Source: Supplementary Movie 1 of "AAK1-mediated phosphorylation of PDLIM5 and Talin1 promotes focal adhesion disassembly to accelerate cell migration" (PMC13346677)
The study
The authors study two related kinases, AAK1 and BMP2K, in human retinal pigment epithelial cells (hTERT-RPE1), and ask what they do in endocytosis, focal adhesions and cell migration.

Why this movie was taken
Elsewhere in the study, cells are replated on two coatings to test whether integrin-mediated attachment affects where AAK1 goes. This movie documents the cells themselves on those coatings. Left panel: poly-L-lysine, to which cells attach electrostatically, without integrins. Right panel: collagen, which engages integrins. The cells stably express mNeonGreen-paxillin, a focal adhesion marker (shown in green, with the brightest signal white). Imaging is live TIRF microscopy, which shows only fluorescence close to the coverslip. The supplement says imaging lasted 40 min. Each panel has its own clock, with no units printed: the left runs from 00:00 to 01:19 and the right from 00:00 to 00:39, so they do not advance at the same rate. A scale bar is drawn but its length is not given.

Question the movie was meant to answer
How do cell shape, contact with the coverslip and paxillin distribution compare over time on the two coatings?

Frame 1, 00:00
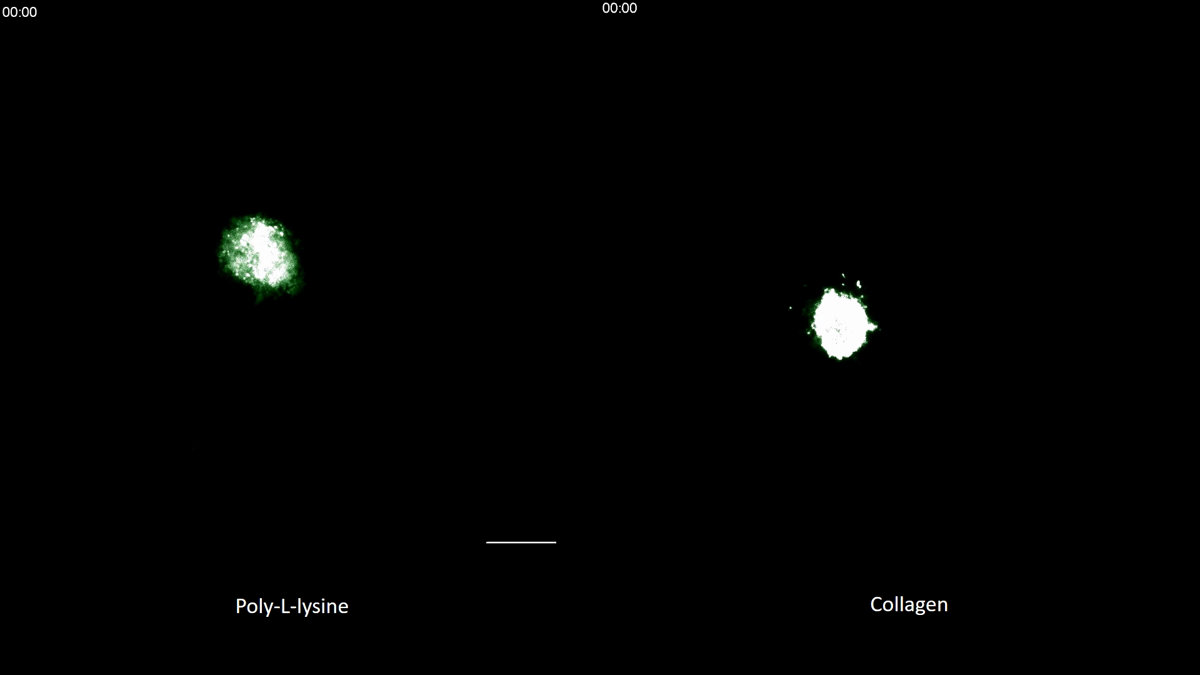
These are single RPE1 cells, recently replated, at the point where touching a surface may or may not become adhesion. On collagen, integrins (typically α1β1 and α2β1) bind the matrix, cluster, and recruit talin, paxillin and FAK/Src. From work in other cells, this signalling drives Rac- and Arp2/3-dependent protrusion, and actomyosin tension then matures small nascent adhesions into elongated focal adhesions. Poly-L-lysine instead holds the negatively charged cell surface electrostatically, so the membrane can lie close to the glass without that signal, although matrix the cell secretes itself could later engage integrins. The comparison therefore separates being attached from adhering through integrins, with paxillin reporting where adhesion complexes assemble.

Neither cell has spread yet: both contacts are compact and roundish, and the collagen one is no larger. On poly-L-lysine, paxillin is mottled, strongest centrally and fading toward the margin, which probably reflects cytosolic paxillin in unevenly apposed membrane rather than organised adhesions. On collagen, the cell has a ragged edge with a short projection and a few paxillin spots just beyond it, possibly the tips of fine protrusions making first contacts. Its interior is saturated, so adhesions there cannot be resolved, and expression may differ between the two cells.

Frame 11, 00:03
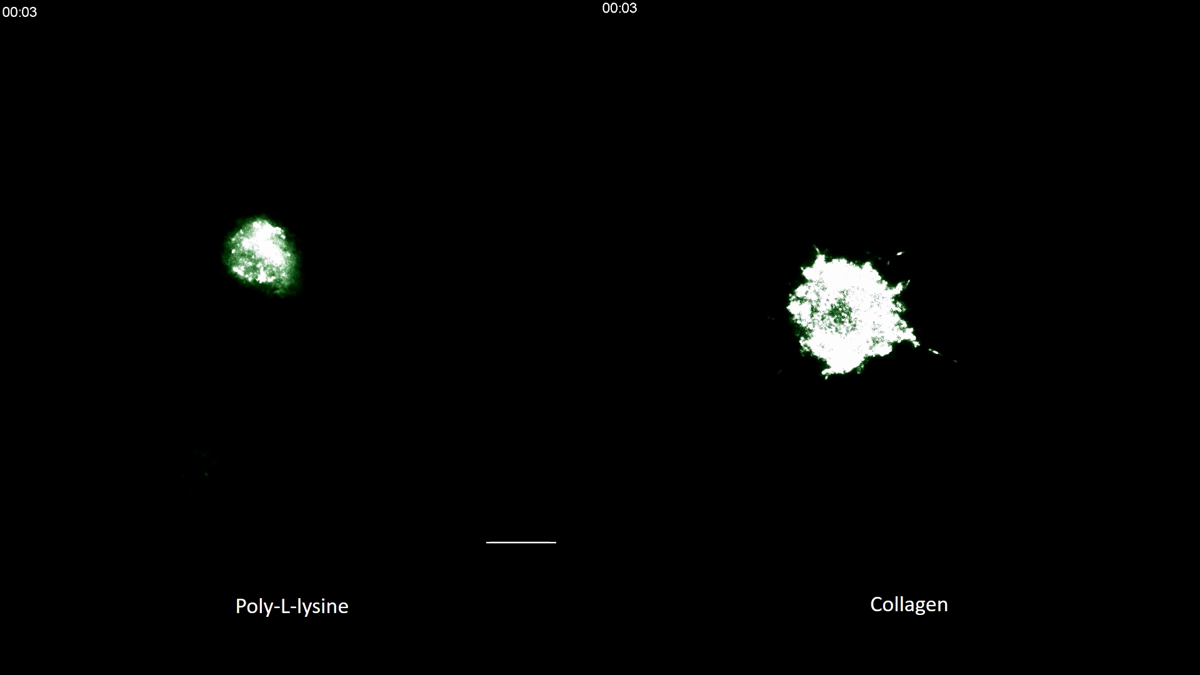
The cell on collagen has begun spreading actively, while the one on poly-L-lysine stays attached without extending. The collagen contact has grown to roughly three times its area, advancing on all sides through small, irregular protrusions. Its edge soon reached the place where the first outlying paxillin spots lay, and a short paxillin streak now lies ahead of a pointed corner, roughly in line with it. This supports the idea that fine protrusions make contacts which the wider margin then fills in, probably by integrin-triggered, Arp2/3-driven actin assembly.

Paxillin has thinned into a mottled patch at the cell's centre while staying dense toward the margin. New adhesions are probably recruiting it outward, though the central membrane could also be lifting from the coverslip; saturation still hides individual adhesions.

On poly-L-lysine, the contact has shrunk slightly, losing some of its faint fringe, and paxillin remains in central patches and puncta. Electrostatic attachment alone has not started spreading here.

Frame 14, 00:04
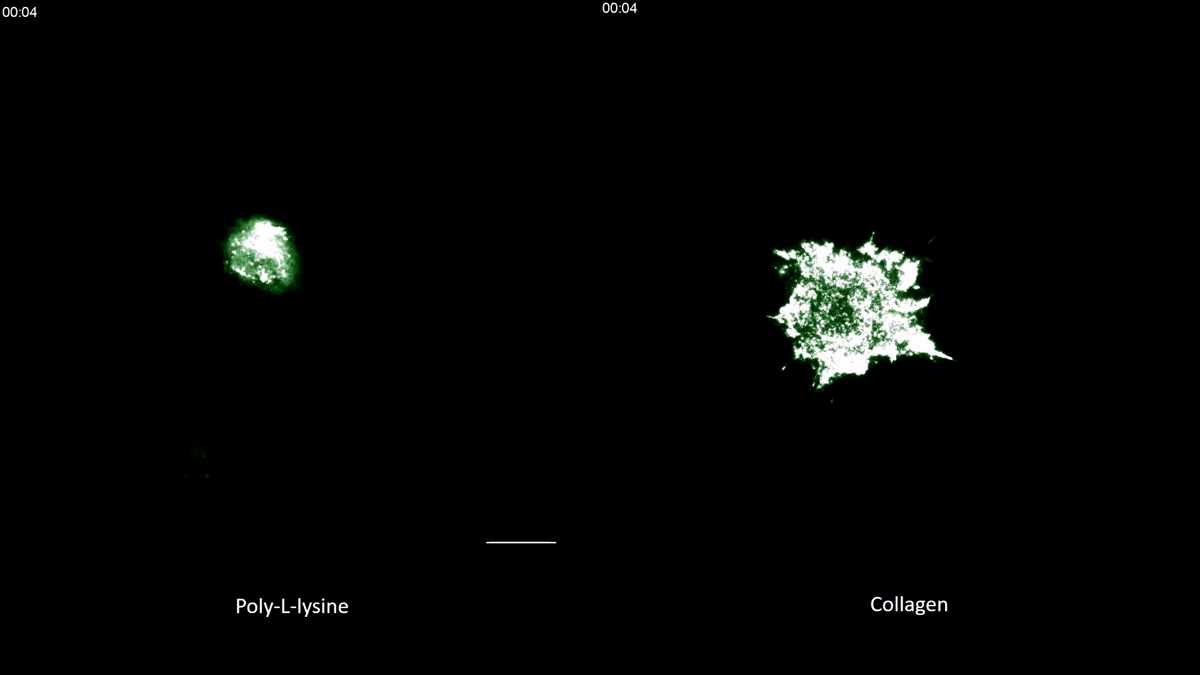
The cell on collagen keeps spreading, and its advance now looks guided by fixed contacts rather than uniform. Outlying paxillin marks from the previous frame stayed put while the cell reached them: the margin has engulfed the streak ahead of the pointed corner, and a tapering spike extends to a fainter mark beyond it. A spike on the opposite side has also reached an earlier faint spot. This strengthens the idea that fine protrusions anchor first and lamellipodia fill in behind. Between these points the edge lags or bows inward, giving an angular outline, perhaps because actomyosin tension already pulls between anchors.

Paxillin's dim centre has widened and speckling now extends outward, while the margin stays dense. This fits recruitment to peripheral adhesions, but a thinning cell would also leave less cytosolic paxillin in the TIRF field.

On poly-L-lysine, the contact barely changes. Paxillin concentrates somewhat more toward one side, without elongated adhesions or protrusions.

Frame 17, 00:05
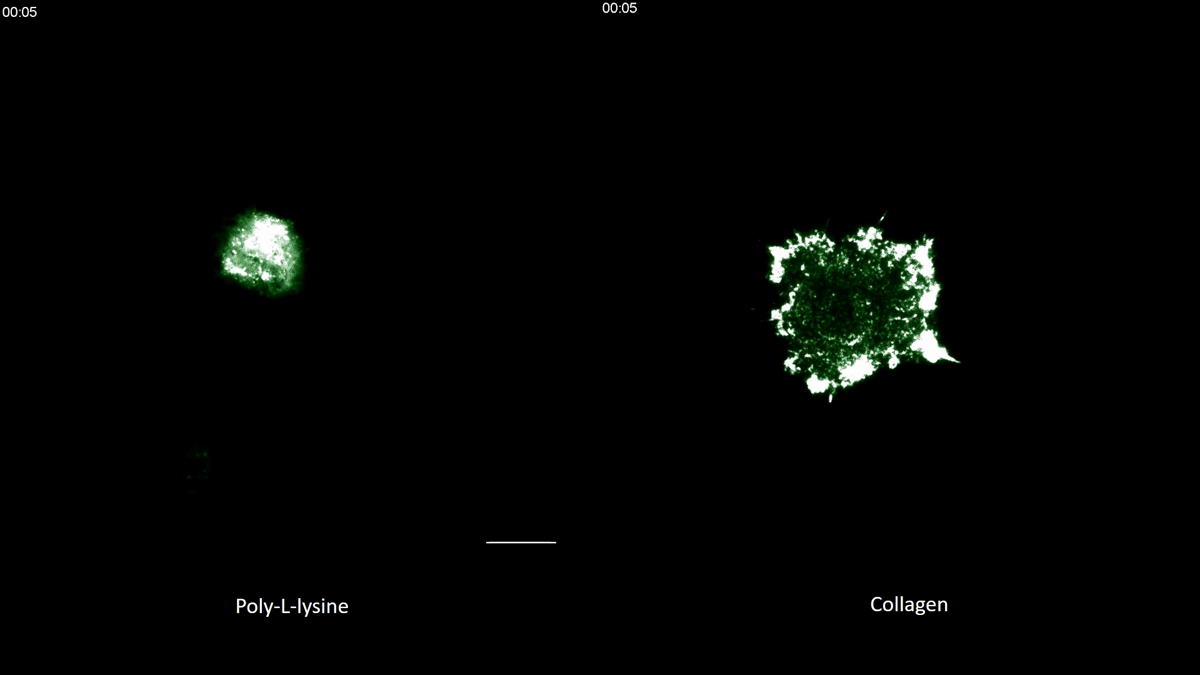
The cell on collagen is now concentrating its adhesions at the periphery. Paxillin has dropped sharply across the interior but stays dense in separate patches along the margin, especially at the corners. Contact area grew only modestly, so spreading alone is unlikely to have diluted it this much. Early ventral complexes are probably disassembling while marginal ones persist, although loss of cytosolic paxillin from the TIRF field as the cell flattens could contribute. Speckles persisting across the interior make wholesale lifting of the central membrane less likely.

The margin has filled several notches, leaving a squarer outline. One corner has reached the site of an earlier outlying mark, and another mark has become a stronger streak just ahead of the edge, again consistent with anchoring before filling. Short streaks behind one edge may be adhesions starting to elongate under actomyosin tension.

On poly-L-lysine, the cell has enlarged its contact by about a quarter, to slightly more than its size at 00:00, with paxillin still in central patches and no organised adhesions. A single step cannot yet separate slow spreading or settling from fluctuation.

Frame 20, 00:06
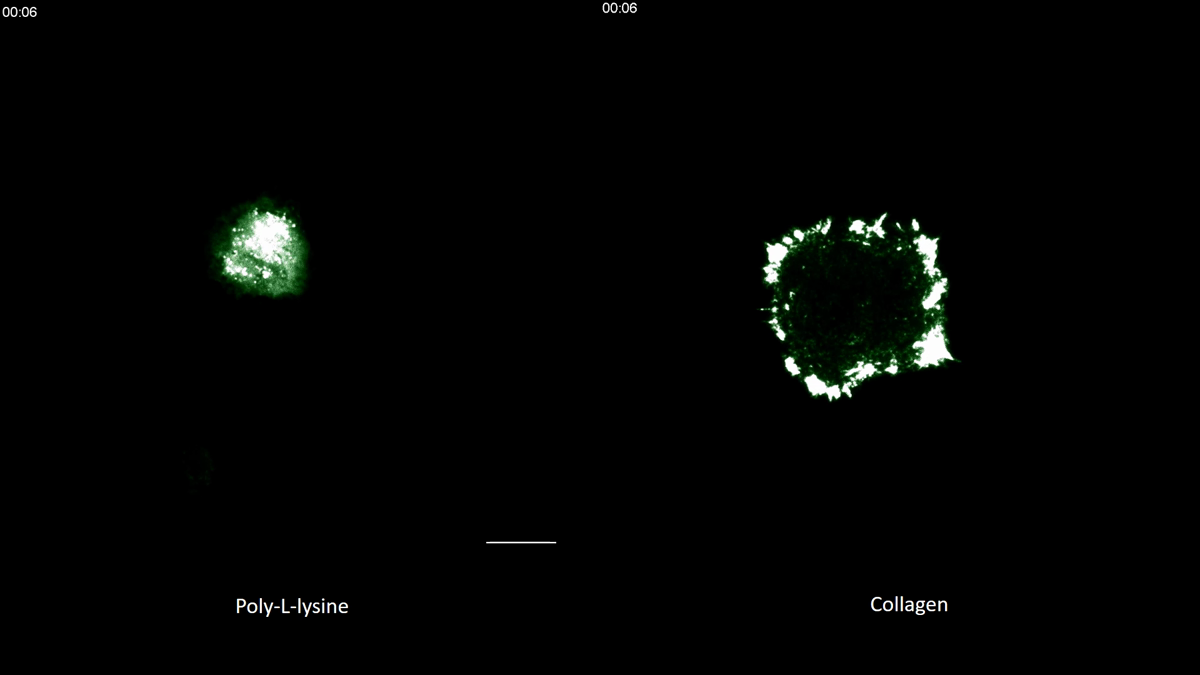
The cell on collagen is shifting from rapid spreading to consolidating a peripheral ring of adhesions. Its contact grew only a little, mostly by filling notches, yet most interior paxillin speckles vanished while marginal patches remained and became more discrete. Early ventral complexes are probably disassembling faster than they form, while traction at the edge stabilises those linked to actin. With so few speckles left, my earlier argument against central membrane lifting is weaker, and both could contribute.

The margin has reached the outlying streaks on two sides, which now join larger patches, again consistent with anchoring before filling. The pointed corner's long tip has shortened while paxillin behind it broadened into a wedge beside an inward-bowed edge, suggesting tension borne at that corner.

On poly-L-lysine, the cell enlarged its contact again, to about half as much again as at 00:04. The gain is mostly a faint, smooth fringe around nearly unchanged central patches. Membrane is probably settling closer to the glass, bringing cytosolic paxillin into view without organised adhesions, though slow spreading could look the same.

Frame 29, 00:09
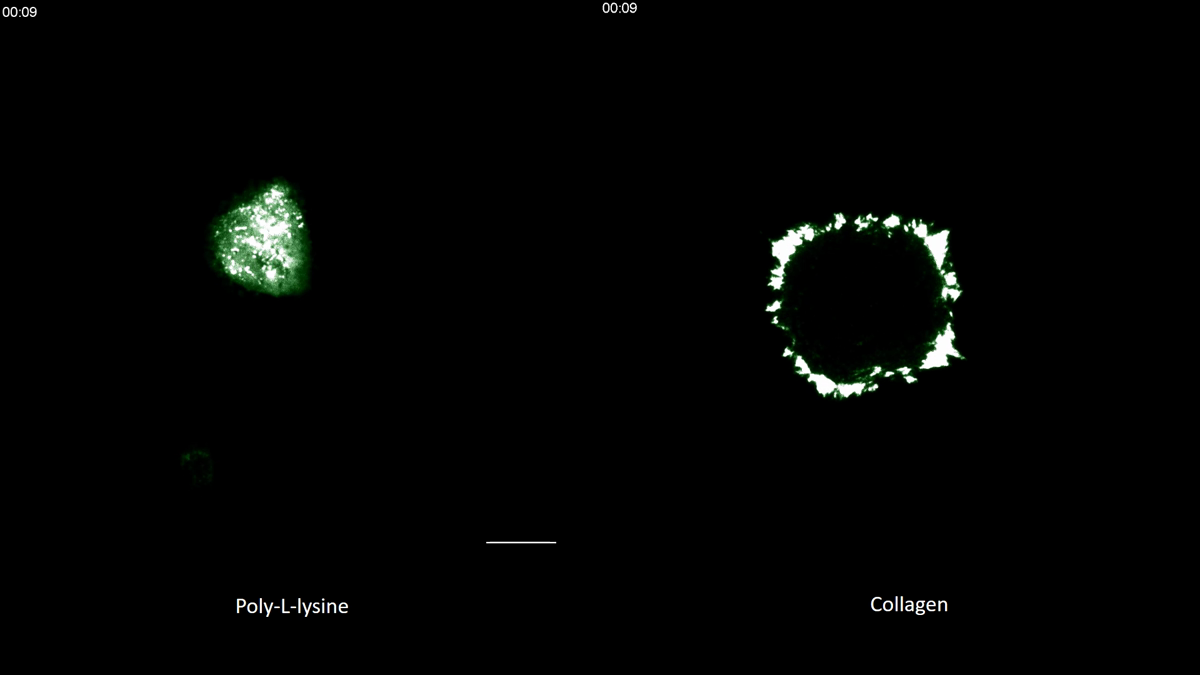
The cell on collagen has nearly stopped spreading and is remodelling its adhesions within a marginal ring. Paxillin has all but vanished from the interior while the outline barely advanced, so clearance has outlasted spreading; disassembly of ventral complexes and lifting of the central membrane both remain possible. Marginal patches largely hold position. A second corner has consolidated into a dense wedge, consistent with adhesions growing where tension converges. One fine protrusion first gained a paxillin streak, then shortened to a stubby patch, so not every leading contact is followed by a filling margin. Short streaks persist along the inward-bowed edge.

On poly-L-lysine, the cell pushed out a narrow lobe that then broadened and merged with the body, making the contact teardrop-shaped. This could be a bleb settling onto the coating or a small actin-driven protrusion. The contact is now almost twice its area at 00:04, so this cell is enlarging its hold on the surface, if slowly. Paxillin's central mass has redistributed into puncta across the contact, perhaps tiny adhesions, but none elongates or collects at the margin. My earlier picture of passive settling now looks too static. A second, much dimmer cell has touched down nearby, as a small speckled contact.

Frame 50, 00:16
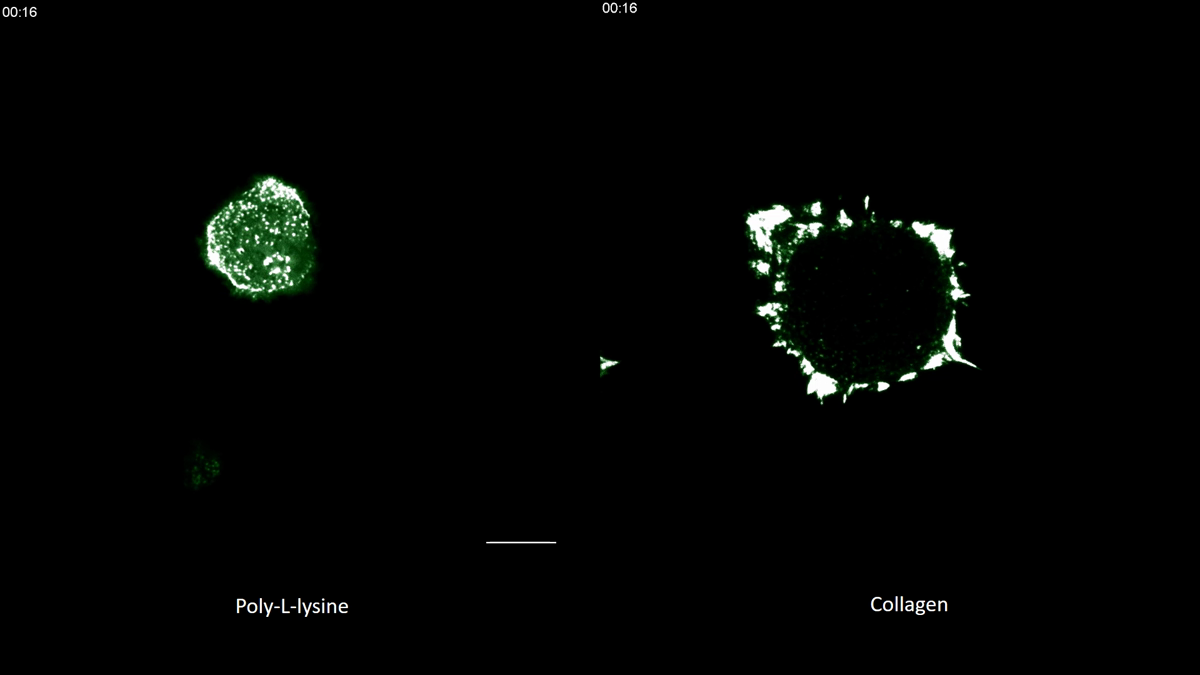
The cell on collagen first consolidates, then resumes spreading at one place, so the near-stop I described was a pause. Until about 00:13 its outline held while marginal paxillin condensed into more separate patches. One corner then advanced rapidly, placing dense new adhesions ahead of the old wedge, which broke up and partly faded behind. Local Rac- and Arp2/3-driven protrusion with adhesion turnover probably explains this. The opposite corner's wedge narrowed as a thin, paxillin-bearing spike extended beyond it, perhaps under tension, but the cell has not retracted there, so this is at most early polarisation. Faint interior speckles have returned, arguing against complete lifting of the central membrane.

On poly-L-lysine, the bright cell keeps enlarging its contact, by about another quarter, and rounds it. The contact is now some 2.4 times its area at 00:04, yet still only about a third of the collagen cell's. Spreading here is therefore limited rather than absent, whether by slow protrusion or by membrane settling. Paxillin's central patches dispersed into discrete puncta, and late in the interval a partial marginal rim appeared. The cell may be assembling small adhesions, possibly through secreted matrix, although tighter membrane apposition could contribute; none has elongated. The dimmer cell's contact stays small.

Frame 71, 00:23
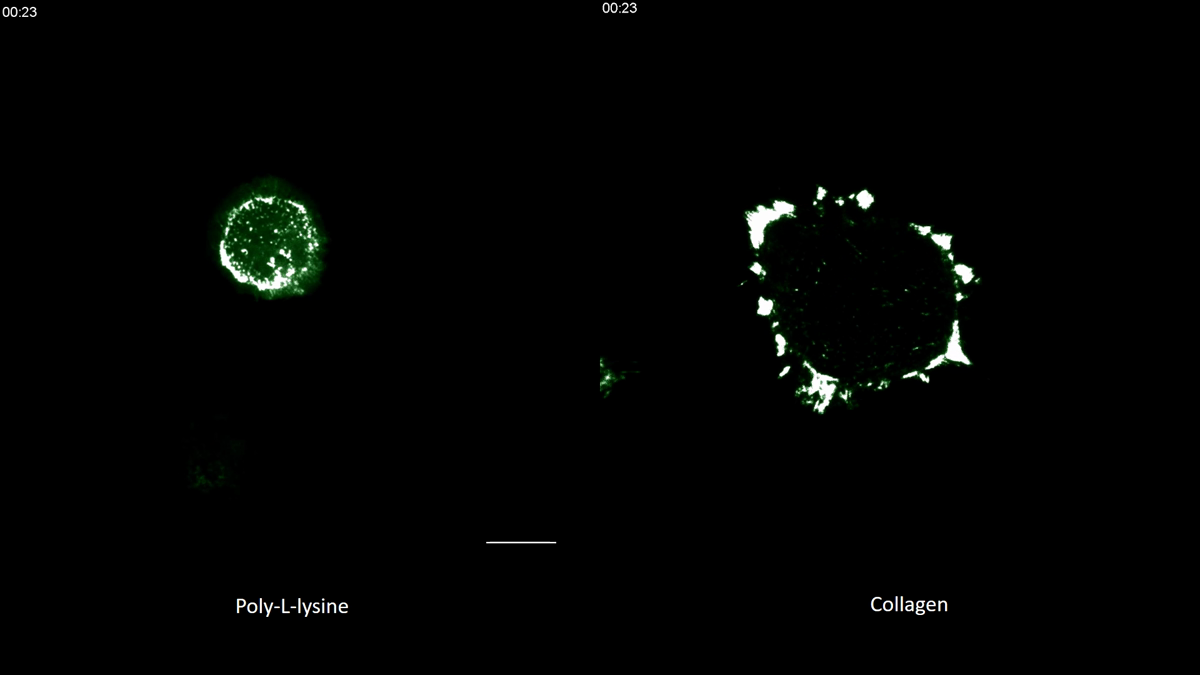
The cell on collagen is turning over its adhesions, replacing inner ones with others farther out. Behind the recently advanced corner, the old inner row of paxillin largely disappeared while the outer patches persisted; one outlying streak thickened into a block, probably as tension and further recruitment matured it. The opposite spike shortened into a compact triangular wedge without clear retraction. Late in the interval another corner advanced, breaking its wedge into many small, presumably new, adhesions. Protrusion thus comes in local bursts at more than one corner, which weakens my suggestion of early polarisation.

On poly-L-lysine, the bright cell converted its partial rim into a nearly complete paxillin ring while interior puncta thinned. Its contact stopped growing at about 00:18, then receded by some 15%, and the ring became rounder and drew inward with it, leaving a faint fringe outside. The slow enlargement has therefore given way to retraction. Cortical actomyosin may be drawing weakly anchored complexes inward, although the ring could simply mark the shrinking border of close membrane contact.

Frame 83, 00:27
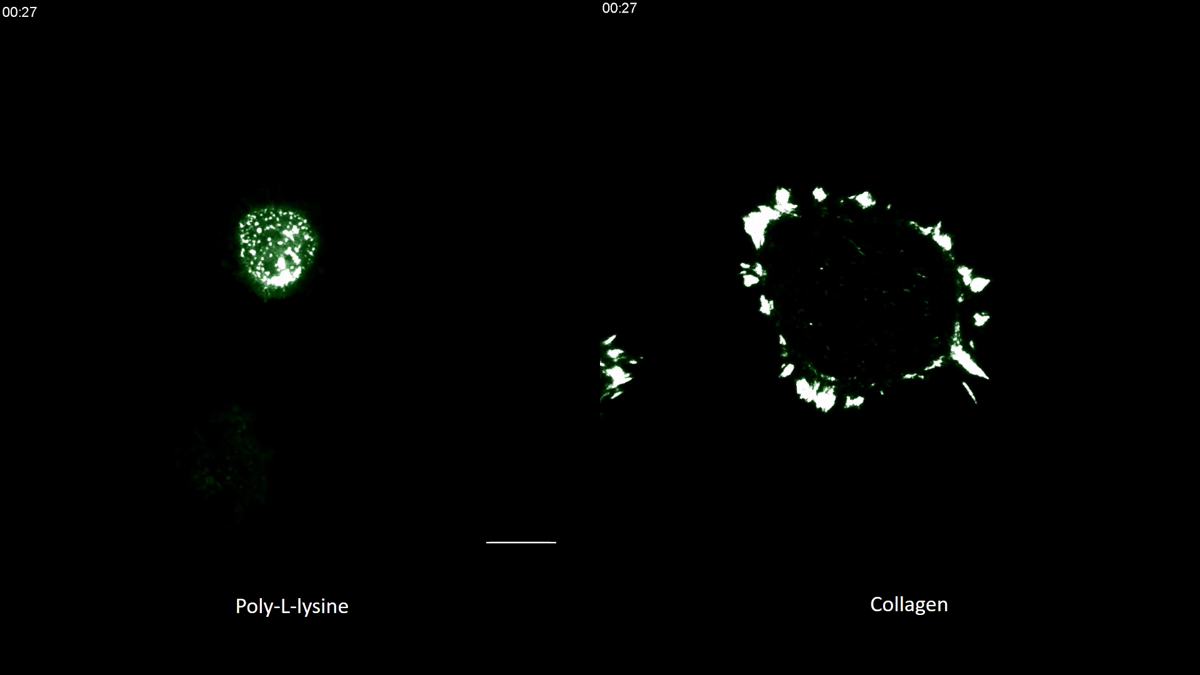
The cell on collagen keeps moving its adhesions outward and maturing them. At the corner with the triangular wedge, a thin spike extended and then thickened into a long paxillin streak as the wedge behind it thinned; a separate streak appeared beside it and strengthened, consistent with local protrusion followed by growth under tension. At the recently advanced corner, the many small adhesions condensed into a few dense patches. A neighbouring cell built similar streaks from faint speckles, so this is not one cell's peculiarity.

On poly-L-lysine, the bright cell lost its paxillin ring almost at once at 00:24, before the contact shrank, leaving puncta and a stronger diffuse interior signal. The ring's complexes may have been weakly anchored. Both cells here brightened in that same step, so a change in focus or illumination depth could explain the diffuse signal, although puncta stayed sharp as the ring vanished. The contact then pulled back, mainly opposite the densest paxillin mass, whose side held its place. Those complexes may provide some anchorage, probably while cortical contraction peels the rest away, but none has become an elongated adhesion. The dimmer cell meanwhile widened its small contact to almost twice its former width, in thin, faintly speckled extensions.

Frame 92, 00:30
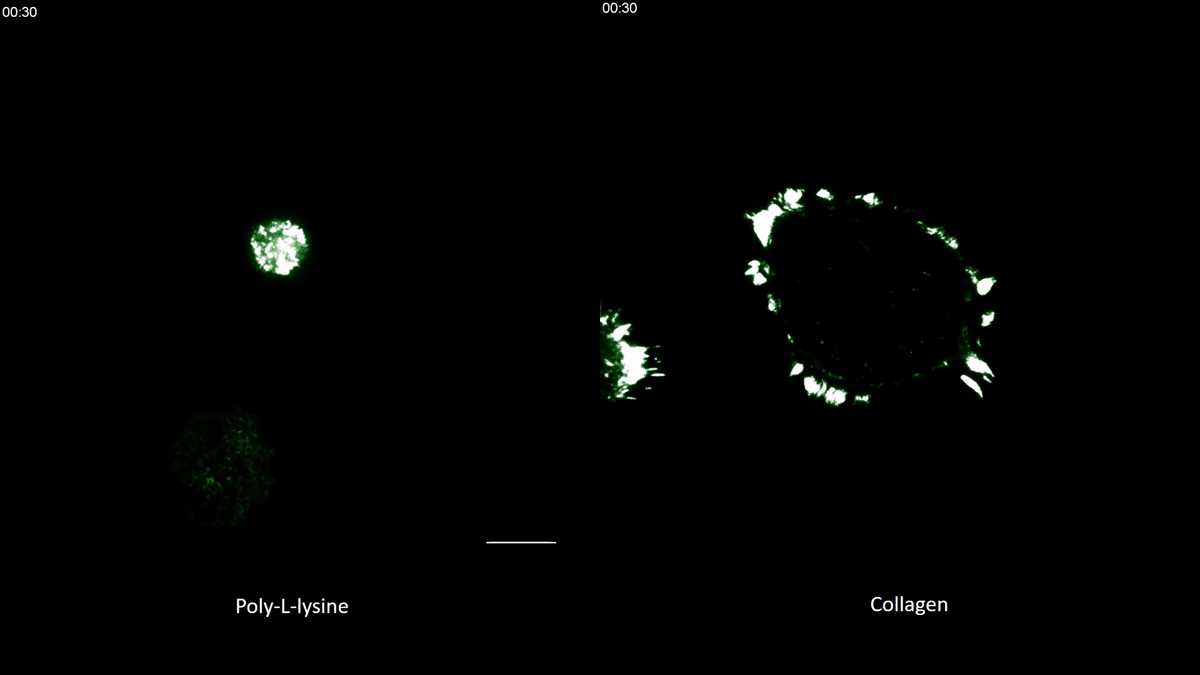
On collagen, the main cell is consolidating while its neighbour protrudes. The main cell's outline holds and most large paxillin patches stay put, but smaller complexes between them fade, especially along two edges. Adhesions bearing tension are probably retained while weaker ones disassemble. At the spiked corner, the side streak thickened as the older one shortened, continuing the replacement there. The neighbour advanced with dense paxillin behind a fan of parallel spikes; one reached about as far as a paxillin spot that had appeared ahead of its edge, again fitting anchoring before filling.

On poly-L-lysine, the bright cell's contact shrank steadily to a small disc, about a quarter of its largest area, packing its puncta into dense patches. The side I thought anchored has pulled in too, so those complexes gave at most brief resistance; cortical contraction probably continues. The dimmer cell did the opposite and kept broadening its faintly speckled contact, well beyond the first's. Spreading is therefore possible on this coating, although this cell shows no elongated adhesions.

